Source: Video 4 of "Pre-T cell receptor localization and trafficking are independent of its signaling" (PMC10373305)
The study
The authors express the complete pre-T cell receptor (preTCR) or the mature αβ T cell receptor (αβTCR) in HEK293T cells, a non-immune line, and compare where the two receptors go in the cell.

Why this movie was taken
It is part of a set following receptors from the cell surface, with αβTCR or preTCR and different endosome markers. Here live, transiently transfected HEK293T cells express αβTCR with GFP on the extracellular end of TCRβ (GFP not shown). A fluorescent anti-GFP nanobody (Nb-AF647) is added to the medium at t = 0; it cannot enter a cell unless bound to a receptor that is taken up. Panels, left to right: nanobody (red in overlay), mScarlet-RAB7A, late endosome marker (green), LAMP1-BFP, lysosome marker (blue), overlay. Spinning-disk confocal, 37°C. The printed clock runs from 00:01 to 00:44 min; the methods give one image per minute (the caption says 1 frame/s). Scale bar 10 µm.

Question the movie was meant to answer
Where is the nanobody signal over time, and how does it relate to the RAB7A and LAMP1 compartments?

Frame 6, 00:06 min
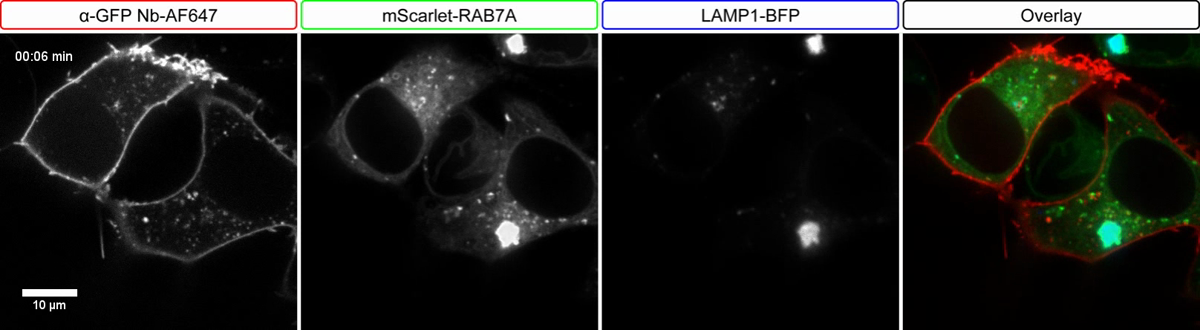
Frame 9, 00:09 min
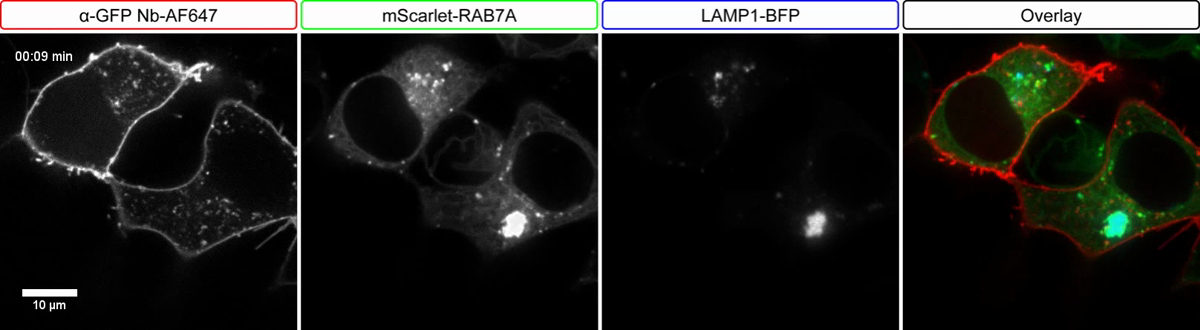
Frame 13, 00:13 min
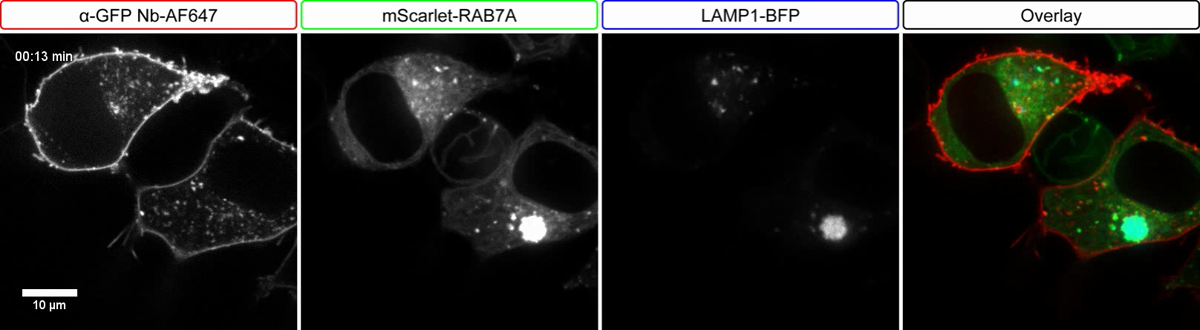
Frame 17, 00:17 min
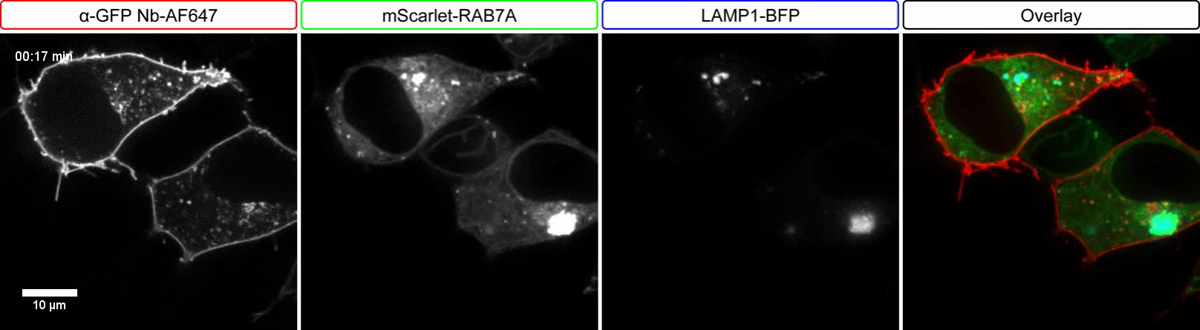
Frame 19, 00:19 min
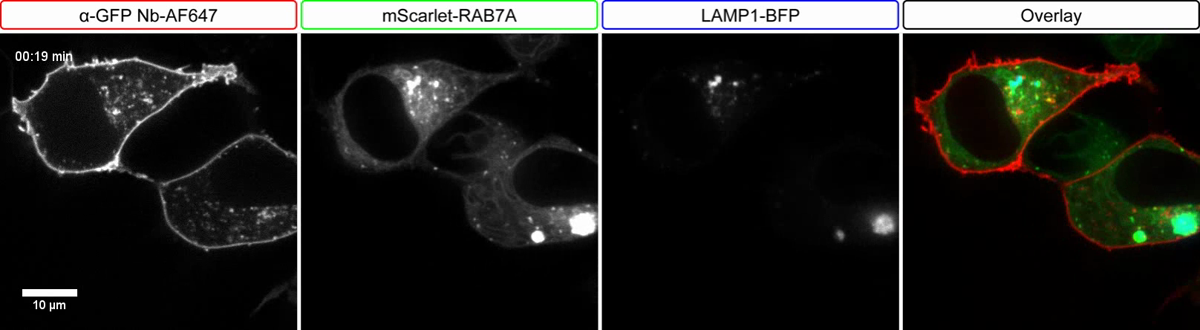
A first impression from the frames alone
Receptor reaches a LAMP1-positive, RAB7A-poor perinuclear site within minutes and stays near it. Seen: a nanobody rod beside the nucleus at 2-5 min becomes a small branched group by 6 min. It lies on a LAMP1 patch with little extra RAB7A, remains for most of the movie, and loosens after 38 min. From known biology, endocytosed cargo normally passes through early and RAB7A-positive endosomes before LAMP1-rich lysosomes, so this timing and composition do not fit ordinary degradation. Inferred: a pericentriolar recycling compartment, trans-Golgi membrane carrying new LAMP1, or a deep plasma-membrane fold still open to the medium. The fold option would explain the speed and has not been excluded.

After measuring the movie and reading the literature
Receptor gathers near the nucleus beside lysosome marker
In one cell, T cell receptor taken up from the surface collects within minutes at a spot beside the nucleus that already holds a lysosome marker; the two share the area and overlap only in part, which fits the recycling compartment the paper already shows but was not tested in this cell.

First, what was not tested: this cell has no RAB11A, Golgi, centrosome, acidity or volume data, so the compartment cannot be named from the movie. The claim rests on one site in one of two labelled cells.

Seen: a nanobody rod lies against the nucleus from frame 1, branches by minutes 4-6 and brightens. Its 1.3 um-radius surroundings rank at or above the cell's 97th LAMP1 percentile in 6 of 6 early frames and 0 of 38 later ones. LAMP1 was there from frame 1.

Shared area does not establish shared organelle. Nanobody and LAMP1 peaks lie within about 0.2 um in 2 of the first 12 frames and 0.4-1.1 um apart in 10. In frames 2-6 the best match needs a 0.67 um shift, against 0.26 um for LAMP1 and RAB7A at the same site. Against my reading, the overlap is still better than at other places in the cell (0.77 against 0.58, chance about 0.02, post hoc), so partial true overlap remains possible.

The rod is low in RAB7A. For the site, raw RAB7A per LAMP1 is lower than elsewhere in frames 1-5 (0.63 against 1.66), but not once puncta are matched for LAMP1 brightness (0.69 against 0.76, p=0.68). 'RAB7A-poor site' is therefore not shown. Nothing marks a change at 38 min.

An open surface fold is unlikely: a dim neighbour's membrane is near plateau by 2-3 min while the site more than doubles from frame 1 to 6. This is indirect.

The LAMP1 link did not repeat in V3 (0 of 9 frames) or the second cell (0 of 8). V3's interior cluster ranks 0.88-0.97 for RAB5A and 0.52-0.65 for LAMP1 at 8, 10, 12 and 16 min. preTCR V6 did show a LAMP1- and RAB7A-rich cluster in 2 of 9 frames, so such co-enrichment is not specific to a recycling receptor.

Inferred: early/recycling endosome tubules reaching the pericentriolar recycling compartment, crowded with LAMP1 organelles (about 70%). Video 7, one cell, shows juxtanuclear nanobody coinciding with RAB11A, and Fig 5 plots RAB5A and RAB11A association. TCR entry into Rab11a endosomes with a half-time near 3 min is published in T cells. Cargo need pass RAB7A only on the degradative route, so the timing is ordinary. Sequential channels make overlap of moving structures unsafe; the authors imaged RAB11A simultaneously for that reason.

New, if anything: close nanobody-LAMP1 overlap in two frames of one cell. A volume with RAB11A and a Golgi marker on simultaneous cameras would settle it.

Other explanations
1. Truly mixed LAMP1-positive sorting/recycling endosome: 10%. For: frames 3-4 and above-background overlap. Against: 0.4-1.1 um peak offsets in 10 of the first 12 frames; LAMP1 percentile falls later. LAMP1 passes through early endosomes in other cells.
2. Arrival in trans-Golgi carrying new LAMP1-BFP: 10%. For: juxtanuclear branched LAMP1 patch; lower raw RAB7A/LAMP1 in frames 1-5. Against: fast; 7 of 12 site puncta in frames 1-5 have RAB7A excess. No Golgi marker.
3. Plasma-membrane fold open to medium: 5%. Against: dim neighbour's surface label 32, 67, 72, 73, 83, 75 in frames 1-6, near plateau by 2-3 min, while the site rose 73 to 168. Indirect: the bright cell's membrane is saturated, and a later-filling fold is not excluded.
4. Direct delivery to lysosomes: 3%. Against: rod is RAB7A-low; Fig 5C LAMP1 fraction about 0.1 at 5 min.
5. Chance juxtaposition of unrelated organelles, bleed-through or compression: about 2%. mTagBFP filter 460/30; frame 1 is blocky, so its values are weak.

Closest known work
Nearest: PMC10373305 (source, opened): alpha-beta TCR on RAB5A and RAB11A structures in the same cells, including a juxtanuclear RAB11A cluster. PMC6763463 (opened passages): TCR zeta sorted into Rab11a endosomes, half-time about 3 min, with a pericentriolar pool; T cells, other reporter. PMC7202783 (opened passages): recycling endosomes associate with trans-Golgi; other cargo and organisms. PMC13193097 (opened passages): new LAMP1 passes through early endosomes and meets Rab11a on Arl8b loss. PMC3200357 (opened passages): 14% of endo-lysosomal vesicles are LAMP1-positive without Rab7. PMC7265453 (opened passages): CD3 zeta in IRAP/Syntaxin 6/Rab4 endosomes. Left as new: only the partial Nb-LAMP1 overlap at one site in one cell.

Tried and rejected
Brightest-cluster search in V3 first caught membrane-adjacent puncta; with wider exclusion it gave a RAB5A-ranked interior cluster only from frame 8. First composites were 1 px off, corrected from a check. Bright-cell membrane normalisation failed by saturation. In the second V4 cell the brightest interior spot moved every frame, LAMP1 percentile 0.00-0.57. My first reading, that site puncta have RAB7A equal to others, ignored their brighter LAMP1; redone as a ratio and brightness-matched. In frames 21-44 the matched ratio is higher at the site (1.11 vs 0.82, p=0.03, uncorrected).

